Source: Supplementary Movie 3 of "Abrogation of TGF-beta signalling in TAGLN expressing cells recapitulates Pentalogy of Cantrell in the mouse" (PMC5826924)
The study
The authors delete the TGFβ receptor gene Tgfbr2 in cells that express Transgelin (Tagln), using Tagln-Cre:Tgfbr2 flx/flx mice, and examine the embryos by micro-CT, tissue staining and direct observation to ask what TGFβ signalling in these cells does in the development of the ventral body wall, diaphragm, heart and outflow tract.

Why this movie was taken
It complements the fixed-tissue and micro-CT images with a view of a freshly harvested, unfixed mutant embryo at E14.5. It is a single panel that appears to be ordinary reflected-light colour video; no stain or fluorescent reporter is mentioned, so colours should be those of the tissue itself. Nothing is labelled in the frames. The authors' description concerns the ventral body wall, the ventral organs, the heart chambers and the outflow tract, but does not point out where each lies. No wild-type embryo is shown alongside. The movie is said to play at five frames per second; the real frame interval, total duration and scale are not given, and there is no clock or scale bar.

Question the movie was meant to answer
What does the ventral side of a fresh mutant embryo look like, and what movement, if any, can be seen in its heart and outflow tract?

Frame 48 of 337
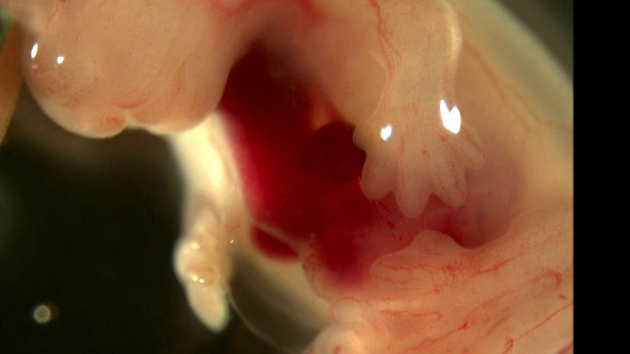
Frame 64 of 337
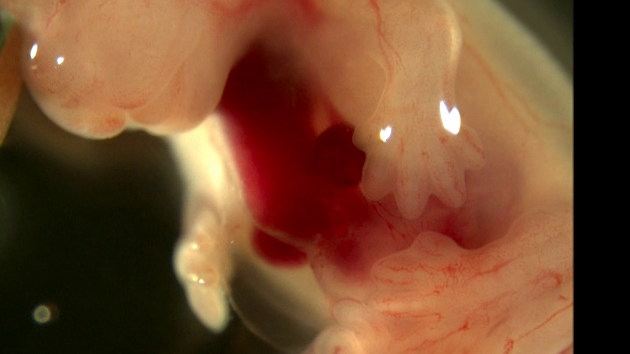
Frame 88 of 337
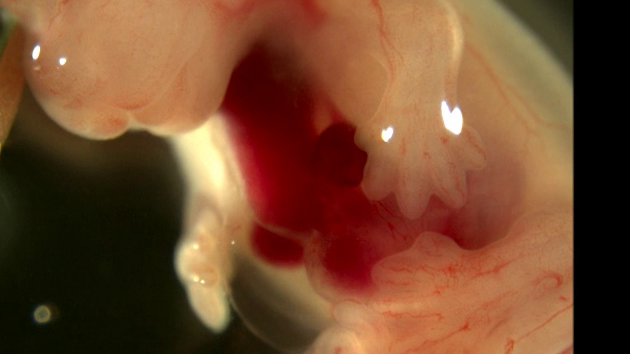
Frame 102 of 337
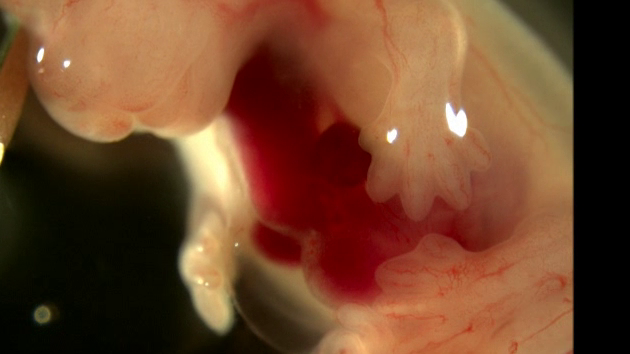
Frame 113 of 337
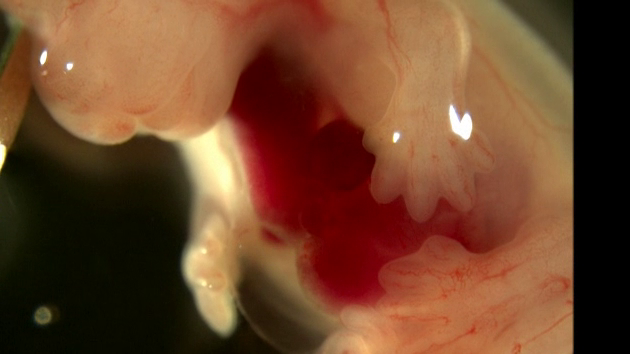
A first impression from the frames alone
Ventricle and headward pool trade blood content back and forth, which could mean backflow from the outflow tract rather than clean forward ejection. Seen: in all three contractions the headward pool darkens as the ventricle pales. It stays dark through the whole contracted plateau (e.g. frames 58-77, 172-182, 269-284), then pales just as the ventricle refills (88-102, 192-211, 297-316). Early refilling also occurs while the presumed atrium shows little loss of area. Known: a normal outflow tract drains onward into the arteries, and closed valves or cushions keep ejected blood from returning. Inference: paling locked to ventricular refilling fits regurgitation through an incompetent or undivided outlet, or a dilated, compliant root that only exchanges blood with the ventricle. The notes read the pool as ejected blood but did not ask where it goes. Simple displacement of overlapping tissue is the main alternative, and venous blood passing through the atrium could also supply early filling.

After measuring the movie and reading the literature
Heart outlet swells and shrinks; backflow unproven
In one mutant mouse embryo, a blood-filled region that is probably the heart's exit darkens in all three filmed beats as the main chamber empties and pales as it refills, but the film cannot show whether that blood goes back into the heart or onward into the artery.

Whether blood flows back from the outlet cannot be tested here: the film shows no flow direction, there is no filmed littermate, and I found no valve or flow data in the paper. What can be tested is the reader's observation, and it holds in 3 of 3 beats of this one embryo.

Each time the ventricle empties, the red region headward of it widens and darkens; as the ventricle refills, it narrows and pales. After drift and lighting correction the gain is 0.066, 0.047 and 0.042 OD units, against 0.013, -0.003 and 0.000 in a hand control. Its dark area grows about 2.3- to 4.2-fold. Only 68 distinct images exist, so timing is coarse. Half-paling falls from 1 file frame before to 8 after half-refilling, depending on beat and threshold.

Sliding contributes but is not enough. The tissue moves 12-17 px, and following it reduces the darkening by about half in beat 1, but only by a fifth or a tenth in beats 2 and 3. A synthetic sliding-only sequence gave 0.001 OD with the same tracker, and no equally dark patch was found nearby in any relaxed phase. I infer that the outlet holds more blood in systole. Depth, overlap and a residual ventricular cavity remain possible because nothing is labelled.

A second pouch at lower left fills throughout systole and collapses only late in refilling. This is atrial behaviour, and its place fits the right atrium in Fig. S4b; both are inferences. Before it has lost 10% of its area the ventricle has regained 61%, 38% and 69% of its own. Early refilling therefore has another source: an unseen atrium, veins, or the outlet. That is the best point for backflow, but area is not volume, and beat 2 falls to 20% at a stricter threshold.

Two results count against backflow as the main source. At those same moments the pool had paled by 72%, 15% and 50%, so in 2 of 3 beats it lagged refilling. And onward emptying or closure of a contractile outlet predicts the same paling. That rival is not shown either: the column changes no more than control drift.

The paper already says ventricular contraction fills the dilated outflow tract. The timing and the late-emptying pouch are what this analysis adds. Wild-type Doppler work reports no regurgitation, while truncal valve regurgitation is known in patients. The other two movies are static. Backflow remains possible, untested, and would be of a known kind.

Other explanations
These overlap, so probabilities do not sum to one.
1. Backflow from outlet to ventricle as a material contributor, 0.15. For: 61%, 38% and 69% of ventricular area is regained before the pouch loses 10% (middle threshold); undivided tract over a VSD. Against: at those times the pool had paled 72%, 15% and 50%, so in 2 of 3 beats it lagged refilling; beat 2 is only 20-38% refilled across thresholds; an unseen atrium, veins or recoil would do the same.
2. Onward emptying or outlet closure in early diastole, 0.3. For: same time course; the embryonic outlet wall can contract (established knowledge). Against: no column change beyond control drift, so no onward bolus seen.
3. Displacement only, 0.1 (lowered from 0.2 after). For: 12-17 px motion; near single-valued pool-ventricle relation. Against: no comparable dark patch nearby in diastole, synthetic check passed. Out-of-plane motion or overlap not excluded.
4. Atrium behind the pool, 0.15. For: dark patch looks continuous with the pouch across a thin line. Against: in beat 1 pool is 72% paled while pouch is near full; pouch adds little (R2 0.953 to 0.960). In beat 2 pool and pouch half-times nearly coincide (203 and 201), which does not separate them.
5. Pool is a residual second ventricular cavity, 0.15. For: legend. Against: it becomes darker and wider as the ventricle empties.

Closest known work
PMC5826924 (source, opened): same movie; already reports systolic filling of the outflow tract. Left over: timing numbers, diastolic paling, late-emptying pouch. It does not address direction of return.
PMC3951091 (opened, matching passages): nearest independent paper. Wild-type mouse Doppler at 12.5, 14.5, 17.5 dpc; no sign of regurgitation at early and late stages, and E/A rising from 0.16 to 0.44. Differs: wild type, in utero, velocities; E/A cannot be compared directly with 2D area.
PMC11832553 and PMC4812612 (abstract openings only): severe truncal valve regurgitation in patients with truncus arteriosus, so backflow in a single trunk would be a known kind.
PMC4852499 (opening only): common arterial trunk in Lrp2 knockout mice. PMC7403774 (opening only): Doppler OCT in earlier mouse hearts, a method that could give direction.
Outflow regurgitation in NFATc1-mutant embryos is from memory; a check did not find it.

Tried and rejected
Disc area by threshold: dominated by lighting and hand overlap, discarded. Areas at three thresholds: early-refill fraction soft, beat 2 20-38%. Column OD for onward flow: inside control drift in beat 2 and at most 0.006 in beat 3, so inconclusive. Sliding only: tested and not supported. Volume conservation: not attempted, 2D projection and extinguished green/blue. Beat rate: frame interval unknown. Searches for the earlier SM22-Cre/Tgfbr2 work (probably ref. 17) gave nothing usable.

